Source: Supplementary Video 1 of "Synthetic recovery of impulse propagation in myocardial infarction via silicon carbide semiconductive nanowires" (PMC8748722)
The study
The authors make silicon carbide semiconducting nanowires, about 20 nm wide and about ten micrometres long, add them to cultured heart cells, and test how the wires and cells interact and whether the wires affect electrical activity. They also test them in injured rat hearts.

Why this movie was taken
It is part of the work on how the wires interact with the cell surface and the actin beneath it. The cells are HL1, a mouse atrial cardiomyocyte line, live-stained for actin with a CellMask green actin tracking stain (green). Nanowires (red) carry the dye Abberior STAR 580; several wires can bundle together. Live laser-scanning confocal imaging, 63x objective, 37 °C, 5% CO2. Single two-colour view, no clock printed. The matching figure used one image every 2 min for 30 min; whether this file has exactly that timing is not certain, as it seems to hold more distinct frames. Scale bar 5 µm.

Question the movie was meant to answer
How do the cell and its actin signal behave over time in relation to the nanowires near the cell?

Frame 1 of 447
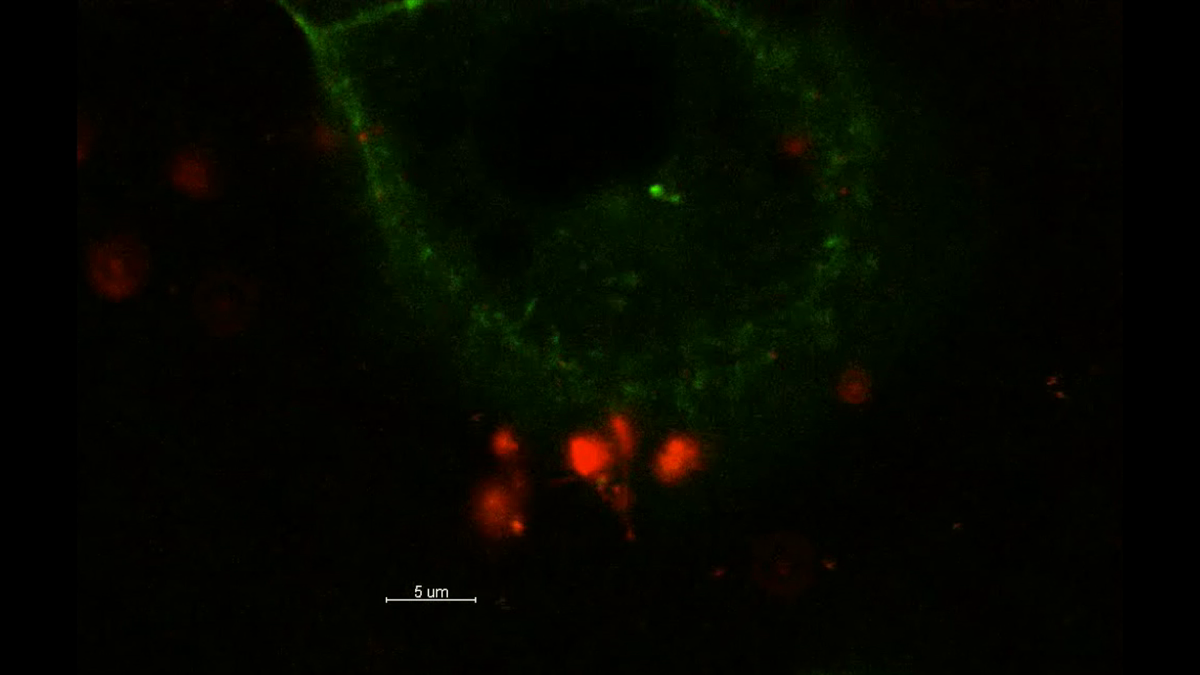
An HL1 atrial muscle cell meets the nanowires through its plasma membrane and the actin cortex just beneath it. This thin, crosslinked mesh constantly assembles and disassembles, and myosin can contract it. It sets membrane tension and, in other cells, drives the protrusions and cups that capture or engulf particles. The experiment asks whether the cortex responds to stiff wires at the surface: reaching toward them, pulling them in, or ignoring them.

At the start, the actin stain outlines the cell as a patchy peripheral band around a dim interior, with a dark, stain-free area that is probably the nucleus. The sharpest, brightest actin lines meet at a fork on one flank, probably where the cell contacts neighbours. Toward the wires the band fades into diffuse signal, suggesting a thin, sloping margin partly outside the optical section. A compact actin-stained spot beside the presumed nucleus could be actin on a vesicle or internalised dye.

The largest wire clusters, each a micrometre or two across and so surely many wires, lie along this faint margin, just beyond the clearer actin band. No actin cup or enrichment surrounds them yet. One section cannot show whether they touch the membrane, and the few wire spots overlapping the cell could lie above, below or inside it.

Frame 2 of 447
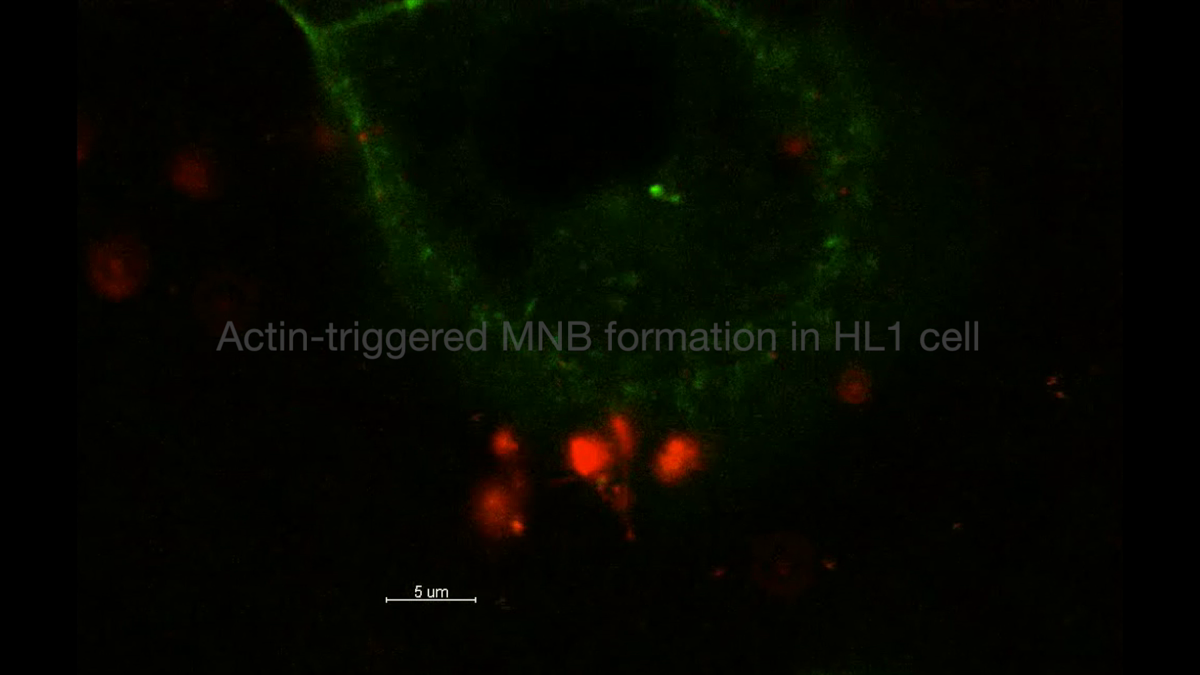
The cell and the wires have not visibly changed. The actin cortex keeps the same patchy spots and short rods, the stained spot beside the presumed nucleus stays put, and the wire clusters still sit along the faint margin with no actin cup around them. Cortical actin in other cells typically turns over within tens of seconds to minutes, so even individual spots holding their pattern suggests that almost no time has passed, or that this is the same image held under a caption. It does not show that the cortex is inactive.

The caption gives the authors' reading, "actin-triggered MNB formation", without defining MNB, and nothing in the cell yet shows it. An active role for actin would be better supported if an actin-rich protrusion grew from the margin toward a cluster, or if actin built up at a contact before the wires moved. Wires drifting or settling onto a passive membrane would need no such actin change first.

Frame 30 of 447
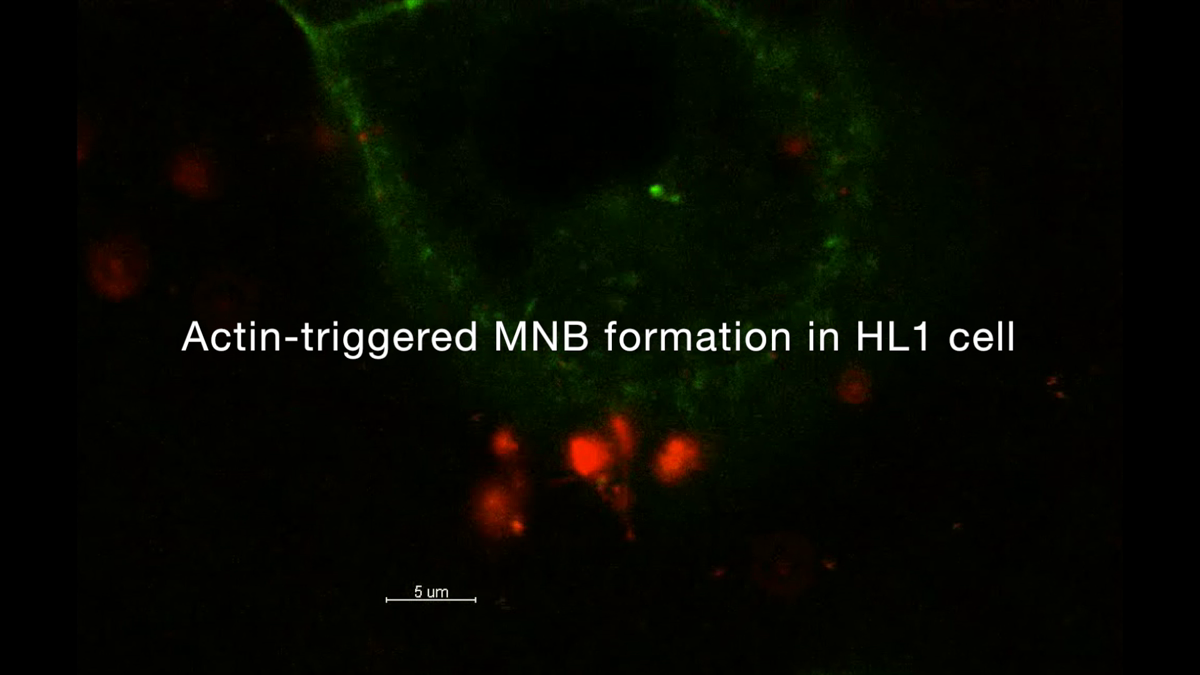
The cell and the wires still show no change: the same cortical actin spots and rods, the spot beside the presumed nucleus and every wire cluster, including the faint ones away from the cell, are exactly where they were. Live cortical actin would be expected to reshuffle at least some of these spots, and any loose wires to jitter, so this is almost certainly one image held under the title, which settles the doubt left in the last note. These frames therefore say nothing about how stable the cortex is or whether the wires are anchored, and they serve only as the starting state.

In that state, one small wire spot already overlaps the sharp actin band on the flank below the fork, with no clear actin build-up around it. It gives a second place, besides the clusters at the faint margin, to look for a local actin response once the recording runs.

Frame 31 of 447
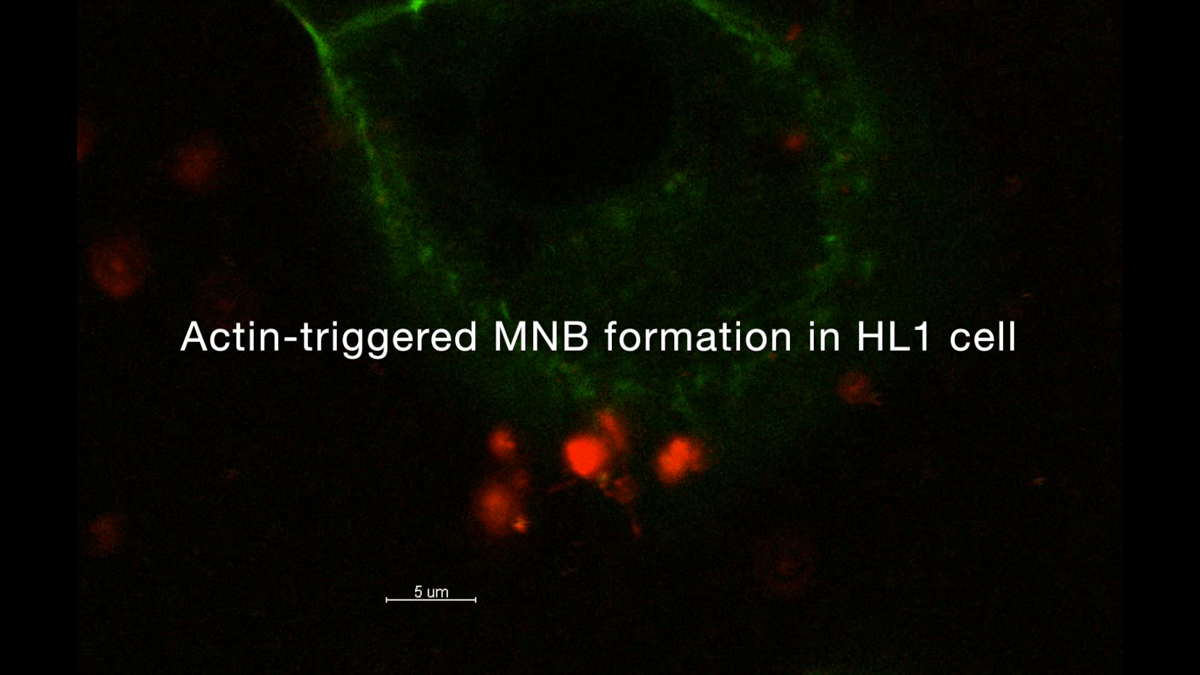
The recording is now running, and the cell is remodelling its cortex while the largest wire clusters stay almost fixed beside it. Several cortical actin spots on both flanks persist, but others have changed, and a short rod near the margin has apparently tilted or been replaced, as expected of a living cortex. The actin band looks sharper, perhaps only from a small focus shift.

The bright spot beside the presumed nucleus is gone, with only a dim one nearby. It probably left the optical section, which fits a mobile vesicle better than a fixed actin structure.

Isolated wires have appeared and vanished around the cell, so they are loose in the medium, whereas the large clusters are held or simply too heavy to move. The elongated cluster nearest the margin has tilted, and actin patches beside its tip are slightly clearer, but no protrusion or cup reaches it. The wire spot on the flank has nearly faded, making a stable contact there less likely.

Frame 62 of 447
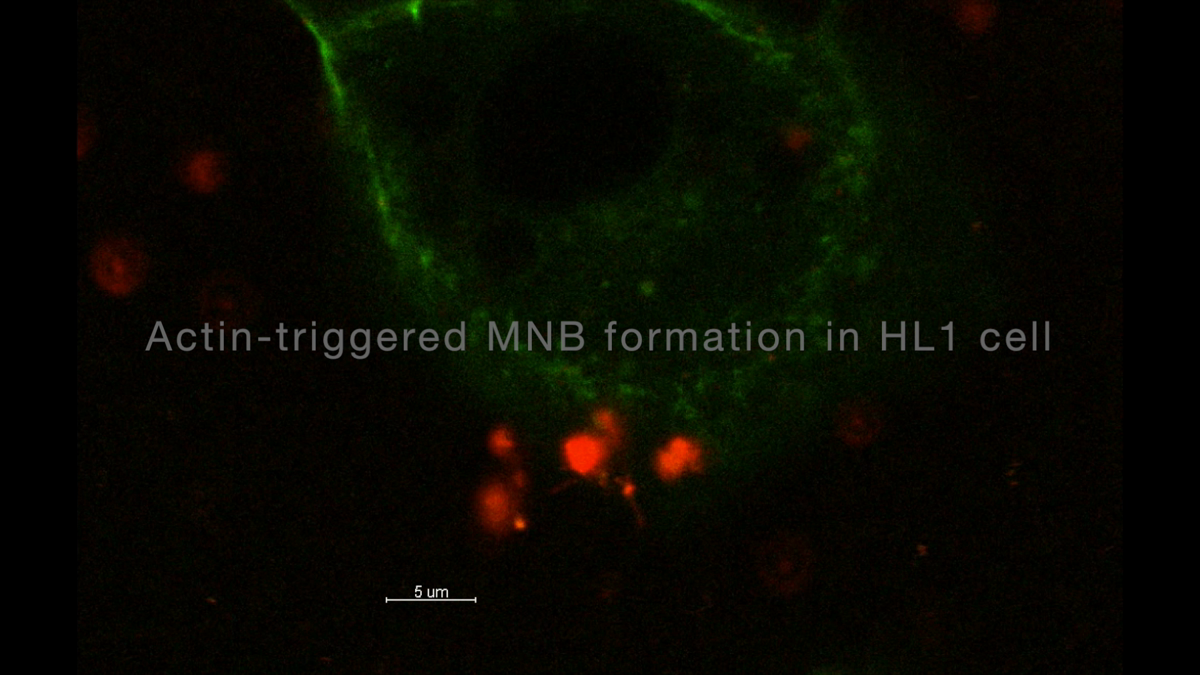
The cell reorganises its actin cortex in a single step between two sampled images. On the flank below the fork, scattered spots have given way to a more continuous actin line, and the opposite flank also looks crisper. Filament bundling or myosin tension could do this, but so could a small focus shift. Each image seems to be held for about thirty frames, which fits the two-minute sampling and makes fast turnover between images invisible.

A small round stained spot has appeared in the cytoplasm between the nucleus and the wires, probably a vesicle; it cannot be matched to the one lost earlier.

The large clusters stay in place, but a loose loop between them has condensed into a bright, compact spot with its thin tail still attached, so bundles can rearrange locally. A smaller, defocused cluster at the cell's rim shifts about two micrometres, partly outward, so it is at most weakly held. Nearby actin shows no clear build-up or protrusion, leaving passive aggregation possible. A wire spot inside the opposite actin band persists while loose wires come and go, suggesting that it is bound to the cell or internalised.

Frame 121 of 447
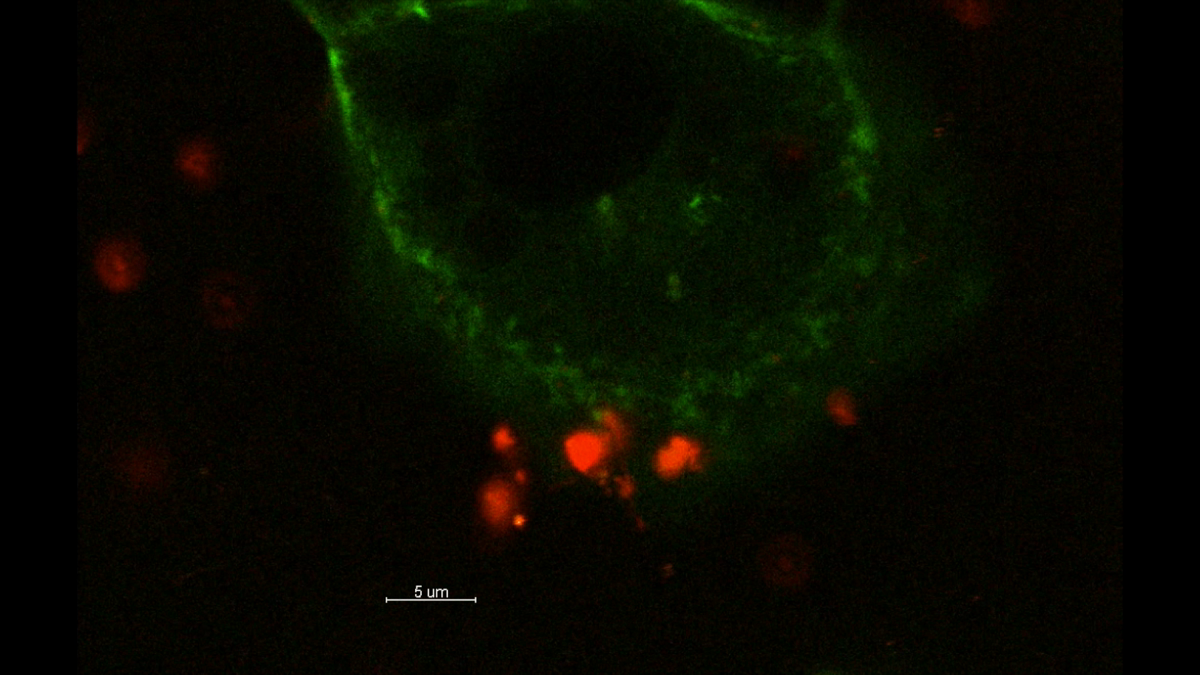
The cell's thin outer margin is now clearer beyond the main actin band on both flanks, but its faint outline has hardly moved, so there is little sign of spreading. Wire clusters well away from the cell also become slightly smaller and brighter, so the focal plane is probably creeping toward the dish where they rest, bringing more of the margin into the section.

At the rim, a wire cluster that was a faint, defocused ring has become compact and much brighter, moving about one and a half micrometres back toward the cell. That is a larger change than the distant clusters show, so it probably changed height too. It could be riding rearward actin flow on the membrane, but drifting or settling could look the same.

Actin patches next to the large clusters are denser, and stain overlaps the tip of the elongated one, a possible contact but not a cup. Deeper in, short stained rods and spots have appeared near the nucleus, perhaps vesicles or actin on them.

The condensed wire spot has dimmed and loosened, so that compaction was not lasting. The wire spot inside the opposite actin band fades while the distant clusters sharpen. It therefore probably lies at another height, on top of the cell or inside it, rather than having detached.

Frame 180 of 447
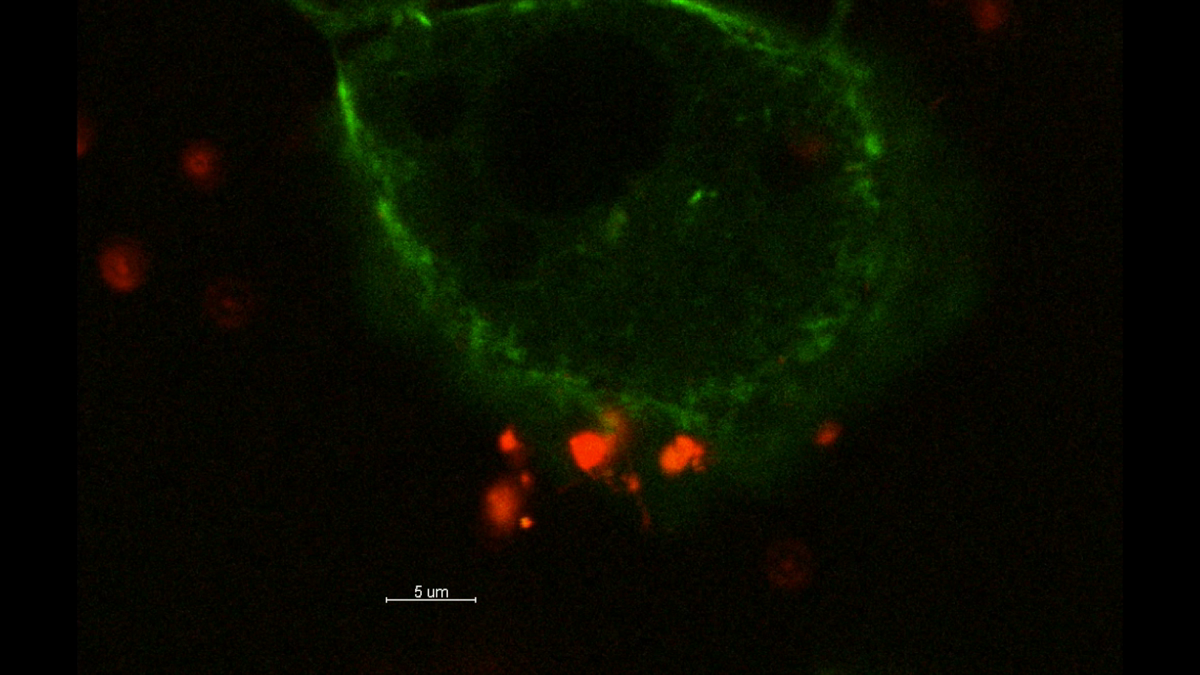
The cell begins to part from its neighbour at the fork. A stain-free cleft about a micrometre wide has just opened there, with a thin strand still joining the two edges. Junction loosening or myosin-driven retraction could do this, although distant wire clusters keep sharpening, so a creeping focal plane may also expose a gap at a lower level.

On the wire-facing side, the patchy cortex draws into a more continuous actin line that runs up to the tip of the elongated cluster. Stain behind the lobed cluster rises about 1.5-fold, against 1.2 to 1.3-fold elsewhere along the band. This is a modest local excess, but no cup or protrusion surrounds either cluster. Stain still overlaps the tip, but a small wire spot outside the cell also carries signal in the actin channel, so overlap alone does not prove contact.

The rim cluster first moves almost two micrometres along the rim, away from the large clusters, and defocuses. It then refocuses more than three micrometres back toward them. That reversal argues against steady inward transport and favours loose tethering or drift.

Near the nucleus, a stained rod reorients while the round spot closer to the wires disappears. The faded wire spot inside the opposite band persists beside a stain-free pocket, possibly a vacuole, so internalisation remains possible.

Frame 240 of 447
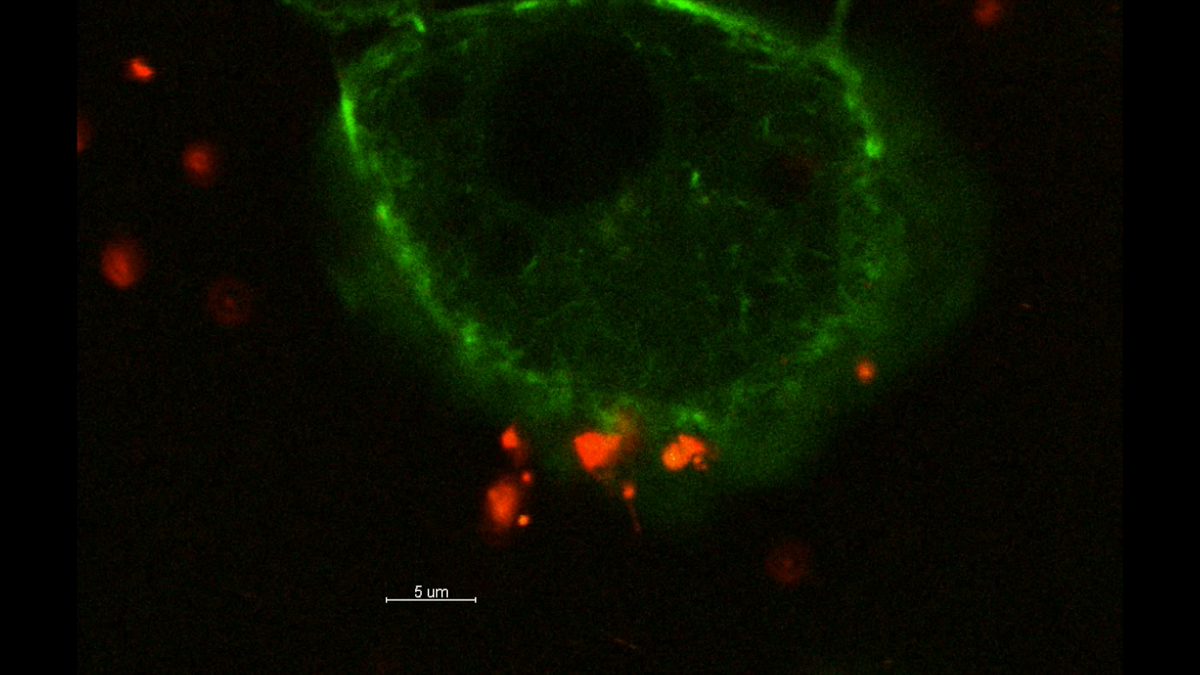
The cell draws further from its neighbour at the fork: the cleft widens to about one and a half micrometres, bridged only by a thin strand, probably a retraction fibre. This strengthens retraction over a simple focus effect, although the distant wire clusters are still sharpening.

The actin line along the wire-facing margin breaks up into patches, so that alignment did not last. The compact patch on the cell side of the lobed wire cluster becomes more distinct and is separate from the wire signal, so bleed-through does not explain it. It brightens by about 40%, but the cytoplasm and much of the cortical band gain about a third, so most of this gain is not specific to the wires. The patch does not wrap the cluster, which stays put.

In the latest image, fine rods and short filaments appear through the cytoplasm and the thin outer margin stains more strongly without its outline advancing. This could be new assembly or a slightly different plane through the cell.

The rim cluster, if it is the same one, jumps about four micrometres back along the margin after holding still. Staying near the rim while reversing favours a loose tether or drift over directed pulling. The faint wire signal by the stain-free pocket fades and partly returns, so internalisation is still unproven.

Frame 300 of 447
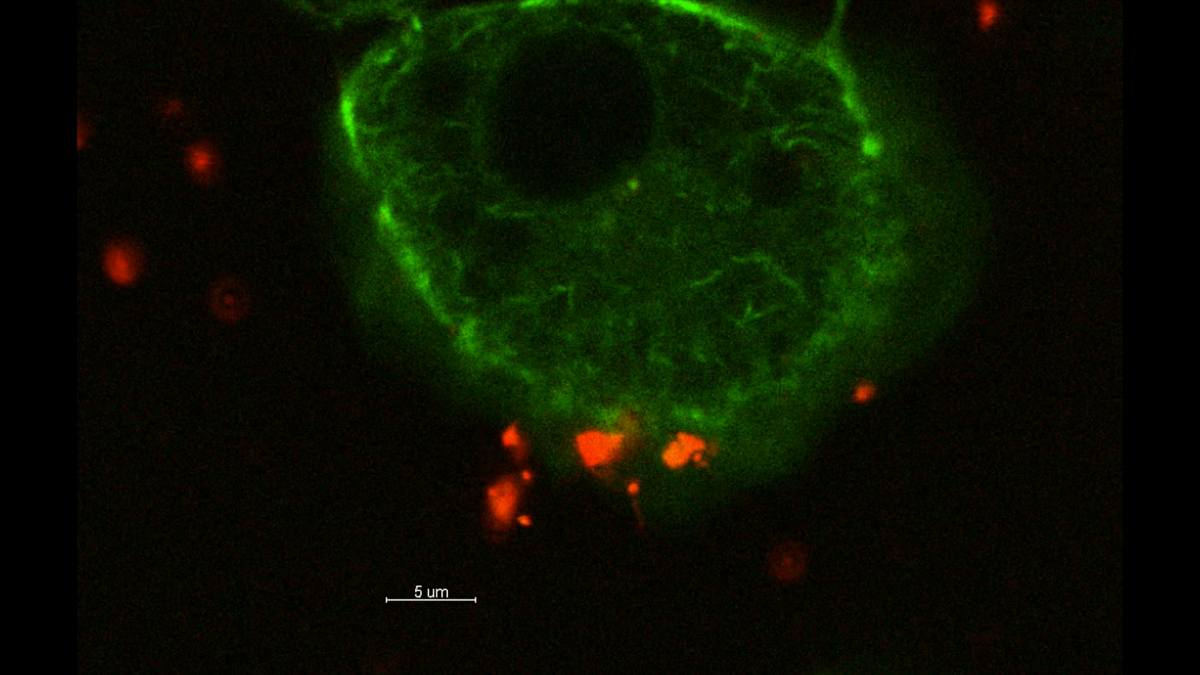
The cell assembles or rearranges thin actin bundles deep in its cytoplasm, while the wire clusters at its margin stay put. A loose set of short filaments first appears between the nucleus and the cortex, and in the next image a longer bent bundle and a small forked one occupy the same region, with curled bundles beside the stain-free pocket. This pattern is replaced rather than just sharpened, which suggests real turnover or sliding. Distant wire clusters sharpen a little more before levelling off, so a small plane shift contributes, but the cytoplasmic stain also rises by about 70%.

At the fork the thin strand to the neighbour disappears, and the cell's corner rounds off behind a cleft that stays about one and a half micrometres wide. Loss of a retraction fibre would look like this.

The actin patch behind the lobed cluster broadens and then becomes more diffuse without wrapping it, and hardly brightens while both flanks gain nearly a fifth, so the case for a local response weakens. The new bundles do not point at the wires either.

The rim cluster moves about two micrometres, partly outward, then partly back, again fitting loose tethering. A dot beside the nucleus carries signal in both channels, perhaps a vesicle holding wire fragments or an autofluorescent lysosome.

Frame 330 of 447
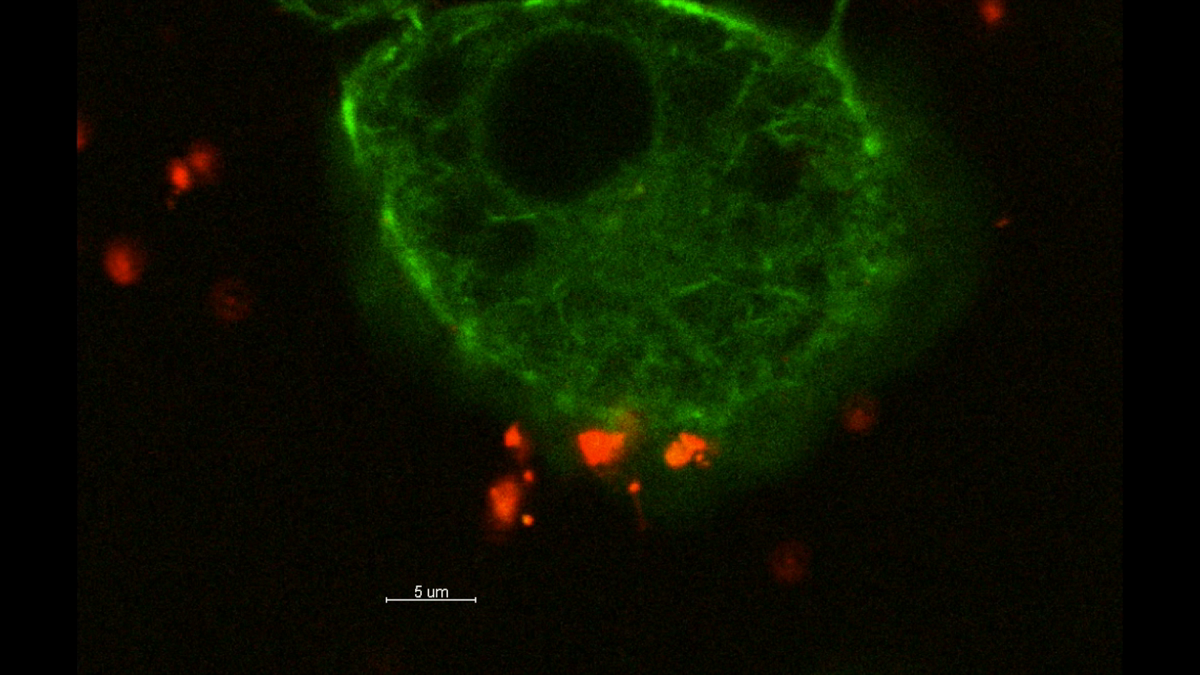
The cell extends its thin internal actin bundles into a looser mesh, still without directing them at the wires. The bent bundle persists as two straighter segments with a weaker link between them, and the forked one fades to a short rod, so some bundles outlast the interval between images and turnover is slower than I implied last time. A new faint bundle slants from this group toward the cortex, and another straight one appears by the stain-free pocket. Polymerisation or myosin-driven sliding could do this. The cytoplasmic stain rises by almost half while the nuclear profile and the wire clusters hold their size, so a shift of the cell through the section explains the gain poorly; more dye in the cytoplasm, or more actin to bind it, is likelier.

The large clusters hold their shape and place. The actin patch behind the lobed one remains small and does not wrap it. The rim cluster defocuses about a micrometre away, again fitting loose tethering or drift. Far from the cell, a new clump of wires has joined a settled cluster, so wires aggregate without any cell contact. The two-channel dot by the nucleus dims, so its identity stays open.

